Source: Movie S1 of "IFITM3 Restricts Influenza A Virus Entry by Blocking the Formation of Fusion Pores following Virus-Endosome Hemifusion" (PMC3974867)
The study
The authors use single-virus imaging in live cells and virus-cell fusion assays to ask which step of influenza A virus entry is affected by IFITM3.

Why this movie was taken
It shows virus entry in human lung epithelial A549 cells without added IFITM3 (the matching figure uses empty-vector control cells). H1N1 A/PR/8/34 particles were bound in the cold, then warmed to 37°C. Green is AF488 on viral surface proteins, a reference for tracking and focus. Red is vDiD, a lipid dye loaded into the viral membrane at a self-quenching concentration; it brightens if diluted into another membrane. Cell and endosomes are not labelled. Single panel, confocal; by the methods, three Z-planes about 2 µm apart every 7–8 s. The printed clock gives time after warming and appears to read h:min:s, about 37 to 72 min (the caption calls it min:sec:msec). Scale bar about 10 µm.

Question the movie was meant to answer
Do the red and green signals of individual virus particles change over time, and if so when, how fast and where?

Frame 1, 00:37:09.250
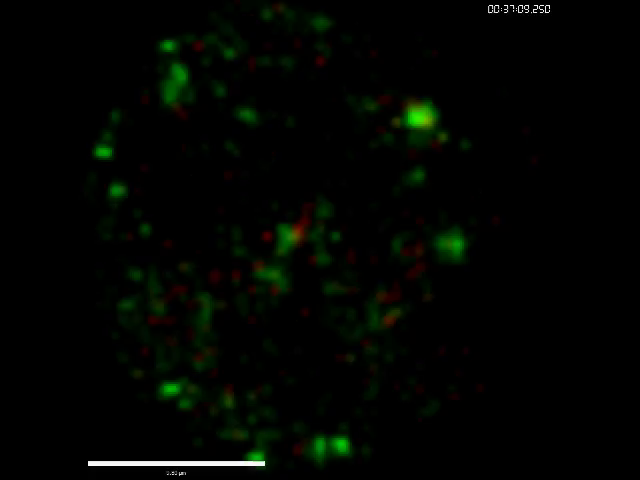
Influenza particles here are entering a lung epithelial cell, which is itself unlabelled; scattered virus spots only suggest its outline, roughly 20 µm across. Influenza haemagglutinin normally binds sialic acid on the surface, and the cell takes the particle up by endocytosis. As the endosome matures and acidifies to about pH 5, haemagglutinin refolds and pulls the viral and endosomal membranes together. Lipids mix first (hemifusion); a pore must then open to release the viral ribonucleoproteins. The experiment probes the lipid step: self-quenched vDiD should brighten when it spreads into the larger endosomal membrane, while AF488 on the surface proteins marks the particle. Brightening would not by itself prove that a pore opened.

At 37 min after warming, most strong spots are AF488-dominated with little vDiD, as expected of particles that have not yet mixed lipids. They lie both near the apparent cell edge and in the interior, so many have probably been internalised. The largest, brightest spot, toward one edge, is too big for one virion and is probably a cluster or several particles in one endosome; it already carries some vDiD. Small vDiD-rich spots elsewhere could be earlier lipid mixing, unevenly labelled particles or autofluorescence; one frame cannot distinguish these.

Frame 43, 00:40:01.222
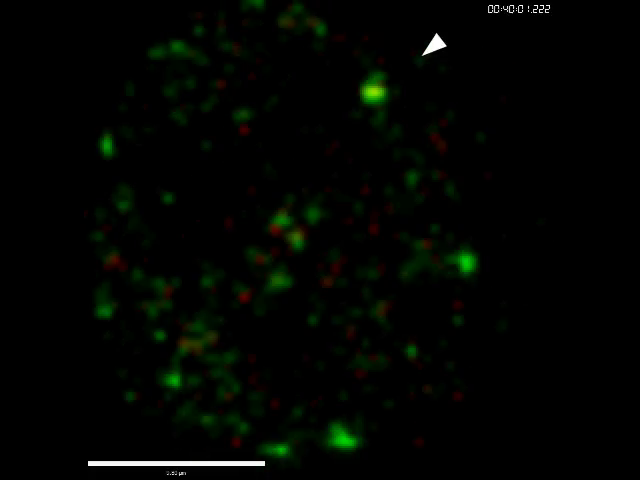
The cell is carrying the large AF488-bright structure back and forth near its edge, best explained by a virus-containing endosome being hauled by motors. From about 37.6 min it runs some 3.4 µm along the margin in 9 s, comes back about 2.5 µm in roughly 25 s, then goes out again about 2 µm before slowing. It ends about 3 µm from its start and slightly farther from the edge. The first run averages nearly 0.4 µm/s, which fits a microtubule motor, and the reversals suggest dynein and kinesin alternating, although neither is labelled. The motion strengthens the case that this virus is already internalised; several AF488 spots along the cell margin stay nearly in place, and could be at the surface or in less mobile endosomes.

Lipid mixing is not yet evident. vDiD on the moving structure waxes and wanes and lies beside the AF488, by up to about 1 µm, during the fast moves; it overlaps more evenly once the structure slows, but shows no sustained jump. Movement between channel exposures explains much of this, and focus may add to it. The other bright AF488 spots still carry little vDiD, so their viral membranes have probably not merged with the cell's.

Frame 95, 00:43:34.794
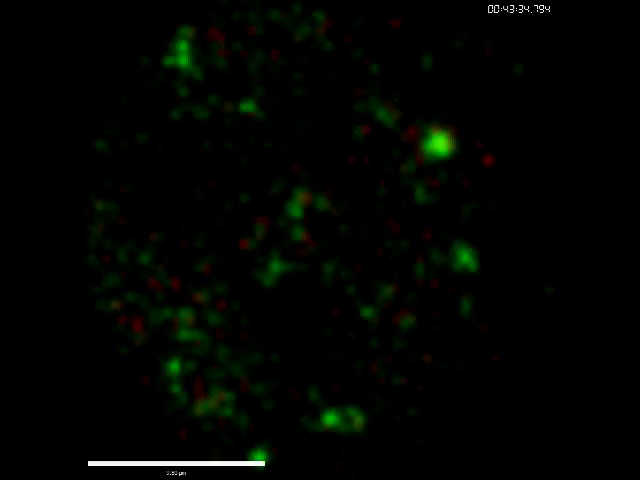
The virus-carrying endosome is still being moved through the outer cytoplasm, and its virus has not shown lipid mixing by 43.5 min. It first drifts about 2.5 µm along the margin in some 70 s, then jumps about 4 µm farther in a single 9 s step near 41.5 min. That averages at least 0.45 µm/s, too fast and too far for drift or diffusion of so large a body, so a microtubule motor probably drove it. It next turns outward by nearly 3 µm, and from about 42.5 min drifts slowly back, ending about 5 µm from where it was at 40 min. Pauses, a fast run and reversals fit the motor switching suggested earlier, and give no sign yet of sustained transport toward the cell centre.

vDiD overlaps AF488 strongly at 40 and 43 min but lies to one side in between, and the structure ends AF488-dominated with only a weak vDiD fringe. Its total vDiD has no upward trend so far. Hemifusion should give a lasting rise, so motion between exposures, focus or uneven loading is likelier. The virus is probably still waiting for sufficient acidification, though pH is not measured. Other AF488-rich spots also stay poor in vDiD, including one nearly fixed at the nearby margin.

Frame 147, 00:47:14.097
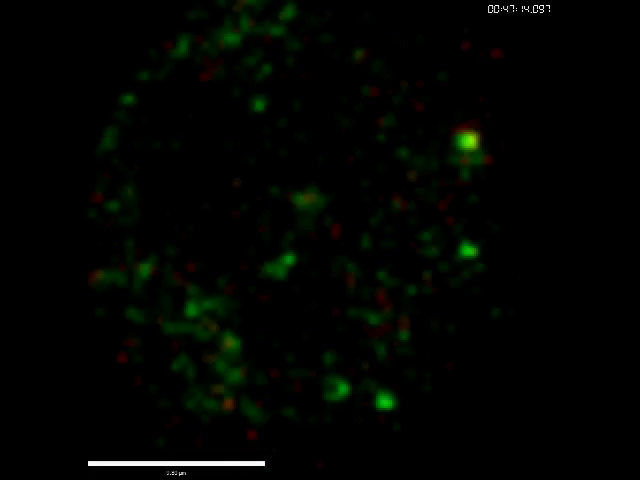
The virus-carrying endosome is now held more locally in the outer cytoplasm, shifting only about 0.4-1.1 µm between most sampled views and ending roughly 1.6 µm outward from its start, without the 4 µm run seen earlier. Motors may be pulling against each other or against a tether, and nothing yet suggests sustained transport inward.

Lipid mixing is possible but unproven. vDiD touches only part of the structure until about 45.3 min, overlaps AF488 strongly at 46.1 and 46.5 min, then weakens relative to AF488 by 47.2 min, though it remains above its 43.5 min level. Averaged over the interval, its vDiD is only about a quarter above the early level. Viral dye reaching the endosomal membrane should stay bright, so this is either a small early release from one particle in a cluster or a focus effect.

Elsewhere, two neighbouring AF488 spots near the cell margin separate from about 1.4 to 2.6 µm, probably in separate endosomes. They and the nearly fixed marginal spot remain vDiD-poor, with no sign of lipid mixing.

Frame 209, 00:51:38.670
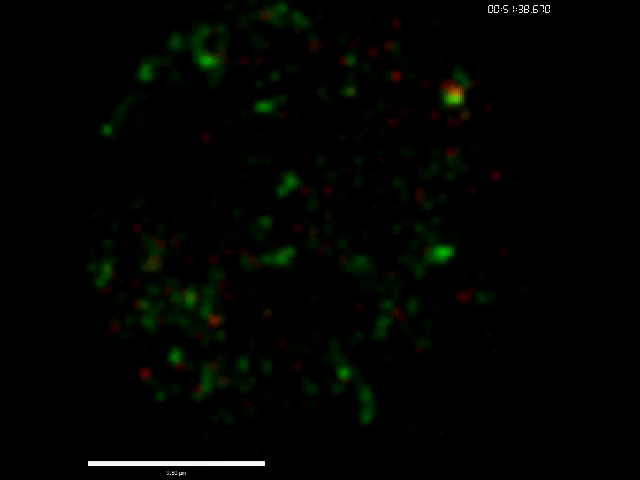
The virus in the tracked endosome is now probably mixing lipids. vDiD on it stays clearly above its 43.5 min level and gains on AF488, strongly from about 48.7 to 49.5 min, and remains prominent at 51.6 min. This persistence fits hemifusion better than the earlier flicker did, and suggests that the 46 min overlap may have been its start. The gain is gradual and AF488 dims somewhat by the end, so focus or bleaching may raise the ratio. By 51 min the vDiD-rich and AF488-rich parts lie side by side, perhaps because only some particles in a cluster have released dye, or because the endosome moves between exposures.

The endosome moves little until 50 min, then travels about 2.5 µm along the cell margin in 1.6 min, so the vDiD gain precedes this transport. The neighbouring marginal AF488 spot, in contrast, drifts about 1.5 µm inward yet stays vDiD-poor, arguing against a cell-wide signal change. Pore opening remains untested.

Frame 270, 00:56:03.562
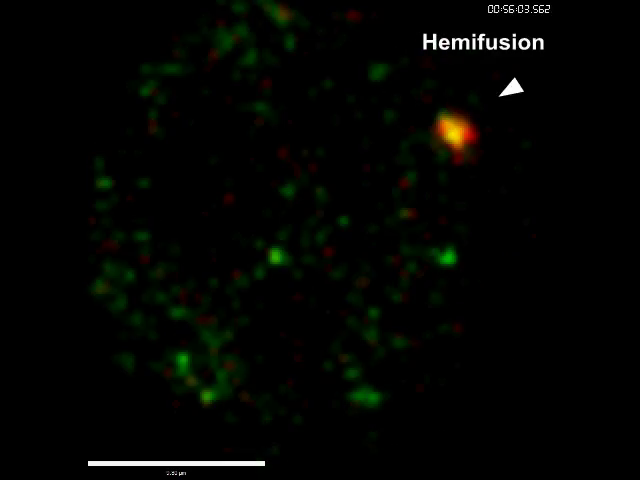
The virus in the tracked endosome now gives its clearest sign of lipid mixing. Its vDiD continues the earlier slow gain, from about twice the early level at 52 min to 2.6 times by 54 min, then climbs faster from about 55 min, reaching nearly five times by 56.1 min and spreading beyond the AF488. The authors' hemifusion label appears at about 54.9 min, when the faster climb begins. That fits quenched dye escaping into the larger endosomal membrane, probably after acid-triggered haemagglutinin refolding. The rise takes minutes and is still under way, so a narrow lipid connection or several particles releasing in turn are both possible. Stepwise dequenching has been reported for influenza in these cells (PMC6347298), so the slow gain may be a restricted first phase. AF488 brightens only slightly, and the neighbouring marginal virus keeps its AF488 and stays vDiD-poor, which argues against focus or a general signal change.

The endosome is very mobile beforehand: after shifts of 2-3 µm outward, inward and back, it travels about 3.6 µm along the margin and then 4.5 µm back between 53.7 and 54.6 min. It then settles within about 0.6 µm as the faster climb starts. It is still in the outer cytoplasm, so mixing here did not require sustained inward transport. Pore opening is not reported by vDiD.

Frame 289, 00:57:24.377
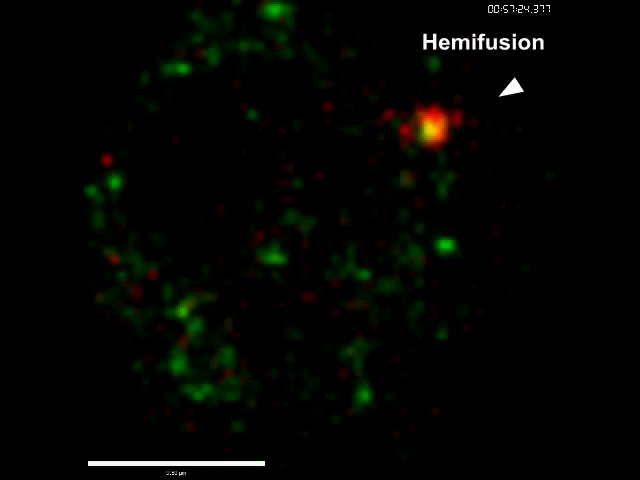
The virus in the tracked endosome is still releasing lipid dye: vDiD never falls back to its earlier weak fringe, and over these 80 s its total climbs by about a further quarter, to roughly six times the early level. A lasting and growing signal is what dye spreading from the viral envelope into the endosome's membrane should give, which supports lipid mixing over the earlier kind of flicker. The vDiD-bright zone widens to about 1.6 µm at half height, while the AF488 core stays near 1.2 µm, so lipid has spread while most labelled glycoproteins stay together. That does not show whether a pore has opened, especially if several particles share the endosome. Small vDiD spots beside it at the end could be dye-carrying tubules or vesicles, but similar specks occur elsewhere.

The endosome shifts about 1.2 µm, pauses until about 57.0 min, then moves some 1.5 µm inward within 18 s, so it remains motile during mixing. The neighbouring marginal virus moves little and stays vDiD-poor, so lipid mixing is not synchronous across the cell.

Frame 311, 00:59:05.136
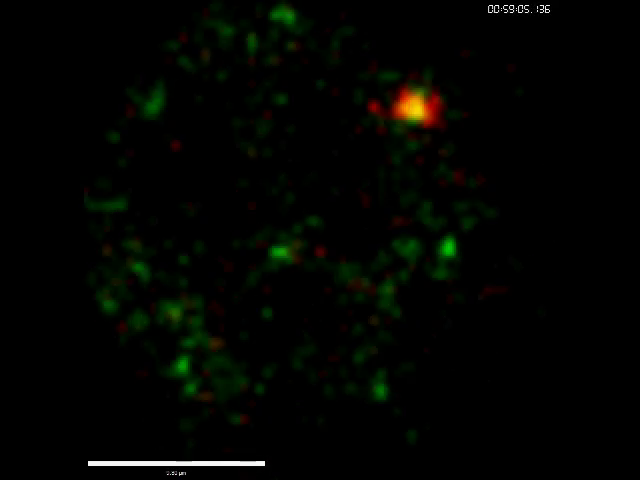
The virus in the tracked endosome has nearly finished releasing its lipid dye: vDiD levels off at about six times its early level, some three to four minutes after the faster climb began. A plateau is expected once dye has evened out between the viral envelope and the endosomal membrane, or once no further particle is merging. The vDiD zone is now about 1.8 µm wide at half height, against 1.1-1.2 µm for the AF488 core, so most labelled glycoproteins remain together. The vDiD rim is tighter around the core near 58.5 min and broader again by 59.1 min. This is within its earlier variation, so it is not evidence of a second fusion event or of pore opening. The small vDiD spots beside it at 57.4 min do not persist as a traceable set, and another lies alongside at the end. That weakens my suggestion of dye-carrying tubules, although brief ones remain possible.

The endosome stays within about 0.4 µm between views until 58.5 min, then moves roughly 1.2 µm along the margin in 37 s, probably by renewed motor transport. The neighbouring marginal virus stays almost in place and vDiD-poor, still showing no lipid mixing.

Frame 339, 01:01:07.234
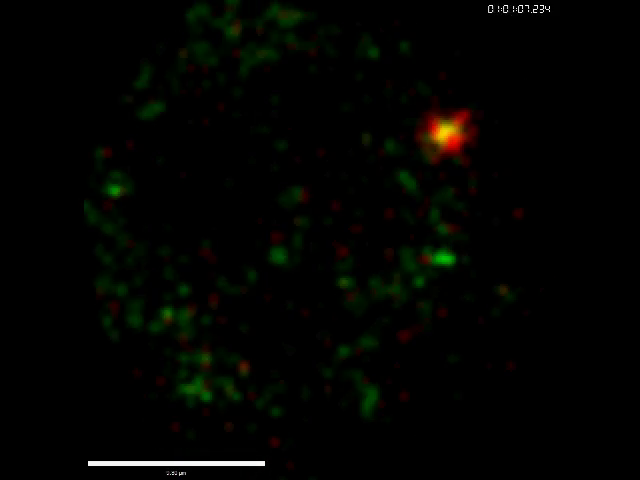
The virus in the tracked endosome stays lipid-mixed, now about six minutes after its vDiD began to climb steeply, and the endosome is still being transported. It holds within about 0.4 µm until 60.0 min, moves roughly 1 µm along the margin by 60.5 min, returns by 60.7 min, then travels about 2.5 µm along the margin and slightly outward in 22 s. This stall, reversal and run probably reflect the same motor switching as before mixing, so lipid merger has not visibly changed how the cell handles this endosome, nor sent it inward.

vDiD remains an irregular halo around a compact AF488 core and holds its plateau, consistent with dye held in the endosomal membrane. Its projections change from view to view, so neither tubule formation nor a further fusion step can be inferred.

An AF488 spot in the cell interior briefly overlaps vDiD near 59.4 min but is AF488-dominated again by 60.0 min, unlike the lasting rise expected of hemifusion. The neighbouring marginal virus stays vDiD-poor, with only a speck beside it at the end.

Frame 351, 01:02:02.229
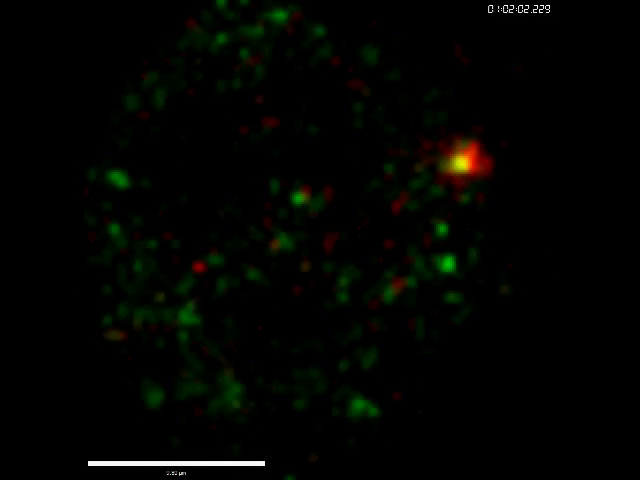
The cell keeps its lipid-mixed endosome nearly parked, then moves it again. Between views it shifts no more than about 0.3 µm until 61.9 min, then covers roughly 1.2 µm in 10 s, along the margin and slightly outward. This stall and short run, probably driven by microtubule motors, repeats the pattern seen before and after mixing.

The virus shows no new fusion step, about seven minutes after its vDiD began to climb steeply. Bright vDiD still surrounds a compact AF488 core, so the dye remains dequenched and most labelled glycoproteins stay together. The halo is fairly even while the endosome is parked, but lies mostly on the outward side after the run. Dye in a fluid membrane should not stay on one side, so motion between the two channel exposures probably explains the offset, although an uneven endosome shape is possible.

The neighbouring marginal virus stays within about 0.4 µm and vDiD-poor; the speck beside it at 61.1 min did not herald lipid mixing.

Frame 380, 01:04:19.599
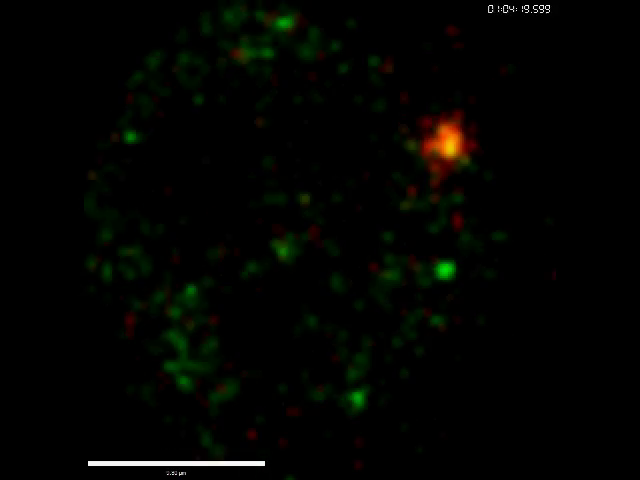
The lipid-mixed endosome settles into a new local position, more than nine minutes after its virus's vDiD began to climb steeply. It moves about 1 µm back along the margin by 62.3 min and returns part of the way by 62.8 min, then shifts only about 0.2-0.4 µm between views, probably because its motors are balanced or it is tethered.

vDiD stays bright, so the dye remains dequenched. Its halo becomes more even by 63.0 min, but lopsided projections reappear at 63.8 min and at the end although the endosome is nearly parked. Motion between exposures therefore cannot be the whole explanation I gave earlier; an uneven endosome or adjoining membrane is also plausible.

By 64.3 min AF488 in the core is a little weaker relative to vDiD, while the neighbouring marginal virus stays AF488-bright. Total AF488 on the structure has not trended down over these two minutes, so a momentary change of focus is likelier than dispersal or degradation of the viral glycoproteins. It is not evidence of a pore. The marginal virus stays within about 0.6 µm and vDiD-poor.

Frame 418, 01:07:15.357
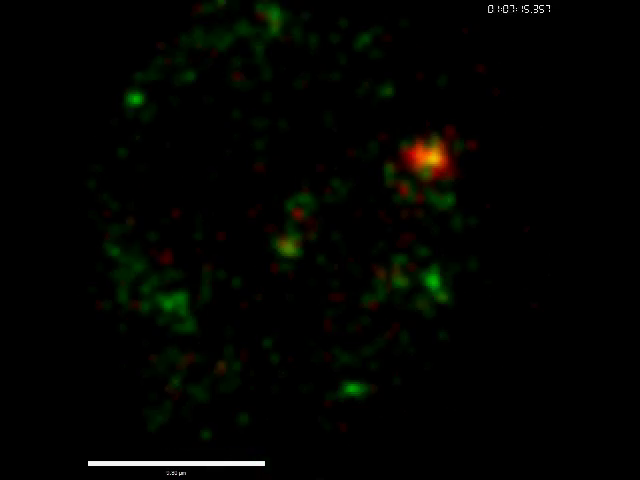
The cell is drawing its lipid-mixed endosome slowly inward, about 12 minutes after its virus's vDiD began to climb steeply. The endosome drifts only about 0.8 µm inward until 66.8 min, then moves nearly 1 µm, mostly along the margin toward the neighbouring marginal virus, in 29 s. It is still in the outer cytoplasm, so this short motor-like run does not establish delivery to the cell centre.

The virus remains lipid-mixed, with vDiD bright throughout, about a tenth above its level when it first flattened. Whether it is held at hemifusion or has opened a pore cannot be told from this dye. Its AF488 core is strong by 65.3 min, then varies and is weak again at the end, more like changing focus or motion than a loss of glycoprotein.

The marginal virus fades and blurs at 65.3 min but returns, probably after leaving focus, and stays vDiD-poor. The interior AF488 spot overlaps vDiD at the end; because its earlier overlap reversed, lipid mixing there needs a lasting rise to be convincing.

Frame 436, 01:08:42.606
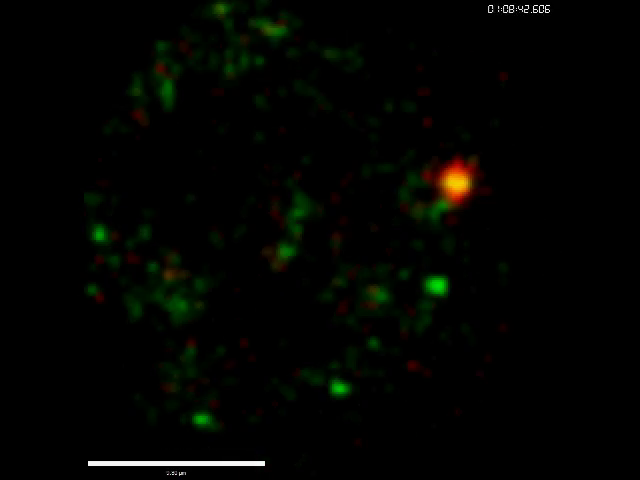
The cell moves its lipid-mixed endosome back outward, so the inward drift I described earlier was not the start of delivery to the cell centre. The endosome shifts about 0.6 µm outward, pauses until 67.9 min, then edges 0.6 µm along the margin. After another pause it moves about 1.4 µm outward and along the margin in no more than 20 s, again suggesting intermittent motor transport.

The virus remains lipid-mixed nearly 14 minutes after its vDiD began to climb steeply. Its AF488 is weak for much of this interval but bright again at the end, when vDiD forms a tighter, rounder halo; neither signal is lost for good, and there is no evidence about a pore.

The interior virus spot returns to AF488 dominance by 67.7 min, so its overlap with vDiD was again too brief to indicate lipid mixing. The marginal virus fades briefly, probably out of focus, and stays vDiD-poor. Another AF488-rich, vDiD-poor spot becomes visible near the far margin and travels about 2.8 µm in 49 s, probably in an endosome that has not mixed lipids.

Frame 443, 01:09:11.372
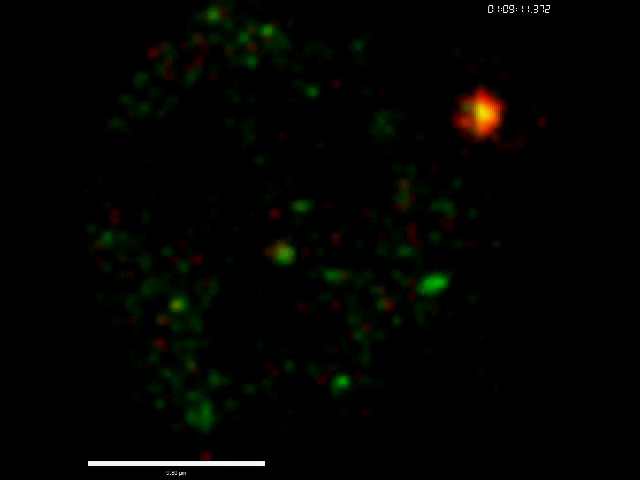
The cell now drives the lipid-mixed endosome through one of its fastest runs, comparable to the 4 µm step it took at 41.5 min, well before mixing. It first backs up about 1.4 µm toward the neighbouring marginal virus, then reverses and covers about 2 µm and then more than 3 µm in successive 10 s steps, along the margin and slightly outward. That averages nearly 0.3 µm/s, within the range of microtubule motors; kinesin probably wins for now, although filament polarity is not seen. Lipid merger has therefore not cost the endosome its ability to be hauled quickly. The unlabelled cell must reach at least this far, beyond most other virus spots.

The virus stays lipid-mixed more than 14 minutes after its vDiD began to climb steeply. Its vDiD halo is broad and ragged during the run, and a faint tail trails inward at 69.0 min but is gone 10 s later: possibly drawn-out membrane, or motion between exposures.

The neighbouring virus shifts less than 0.3 µm and stays vDiD-poor. The interior spot's vDiD overlap flickers again, so lipid mixing there remains unsupported.

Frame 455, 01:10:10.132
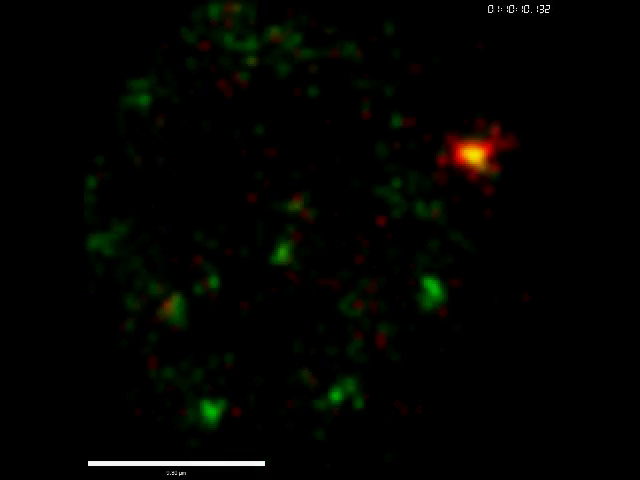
The cell reverses the long outward run, so that excursion was not a lasting delivery to the periphery. It first holds the lipid-mixed endosome at its outermost position for about 50 s, with shifts of roughly 0.5 µm or less between views. It then carries it nearly 3 µm back along the margin toward the neighbouring marginal virus in under 10 s. At about 0.3 µm/s, this matches the outward speed. A handover between opposing microtubule motors, probably kinesin to dynein, would explain a pause followed by an equally fast return.

The virus remains lipid-mixed more than 15 minutes after its vDiD began to climb steeply. Its vDiD halo is ragged early in the pause, more compact at 69.7 min and ragged again after the run, so raggedness does not track motion alone. The AF488 core persists, with no evidence about a pore.

The marginal virus stays within about 0.5 µm and vDiD-poor. The interior spot's vDiD overlap at 69.4 min fades again, as before.

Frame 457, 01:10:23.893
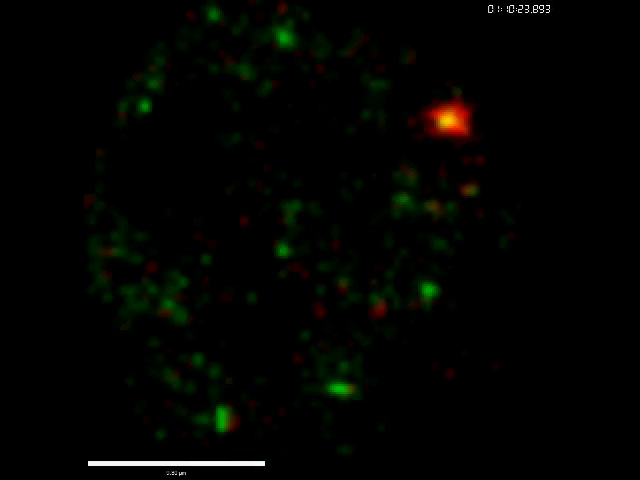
The cell reverses the lipid-mixed endosome yet again. Having brought it back toward the neighbouring marginal virus, it now carries it about 2.3 µm the other way in 14 s, mostly along the margin and slightly inward. The average, about 0.17 µm/s, is a minimum because the path between views is unseen. Such a quick change of direction fits opposing microtubule motors, or a switch of track, and still shows no committed route to the cell centre.

The virus remains lipid-mixed more than 15 minutes after its vDiD began to climb steeply. Its vDiD halo is more compact despite the move, again separating raggedness from motion, and the AF488 core persists, somewhat dimmer.

Two faint spots carrying both labels are now visible between the endosome and the marginal virus. They could be shed membrane or other particles, but many dim spots change at once, so a focus shift is likelier. The marginal virus moves about 0.2 µm and stays vDiD-poor.

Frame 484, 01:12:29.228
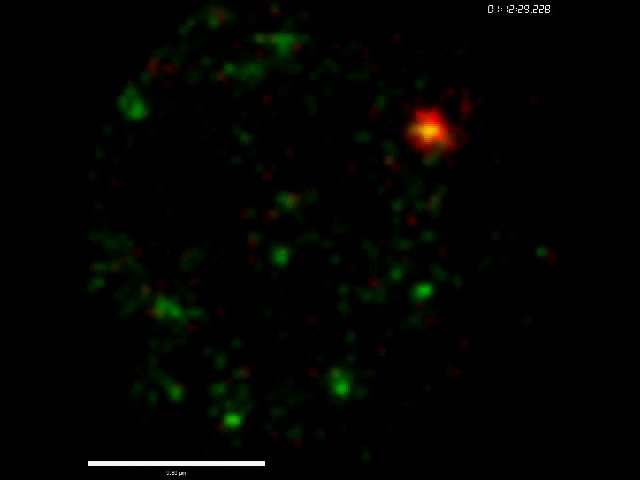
The cell has stopped its fast back-and-forth hauling and now draws the lipid-mixed endosome slowly inward. Steps between views are only about 0.2-0.8 µm over two minutes, for a net shift of roughly 1.2 µm. Opposing motors may be near balance, or a tether may limit them. The endosome is still in the outer cytoplasm, and earlier inward drifts reversed, so this is not evidence of delivery to the cell centre.

The virus remains lipid-mixed about 17 minutes after its vDiD began to climb steeply, with vDiD still more than six times its early level. The halo is broad and ragged at 71.3-71.7 min although the endosome is moving slowly. The AF488 core stays compact but is about a third dimmer for most of these two minutes while vDiD holds. A similar dip at 67-68 min recovered and the marginal virus also dims somewhat, so focus is likely; slow loss of glycoprotein cannot be excluded. Pore opening remains untested.

The two faint dual-labelled spots are not traceable at 70.7 min, which favours a focus change over shed membrane. The marginal virus stays within about 0.5 µm and vDiD-poor. The interior spot still shows vDiD only now and then. Among the spots followed, only the tracked structure shows a strong, lasting vDiD rise, so lipid mixing here is an individual endosome event, not a synchronous cell-wide one.

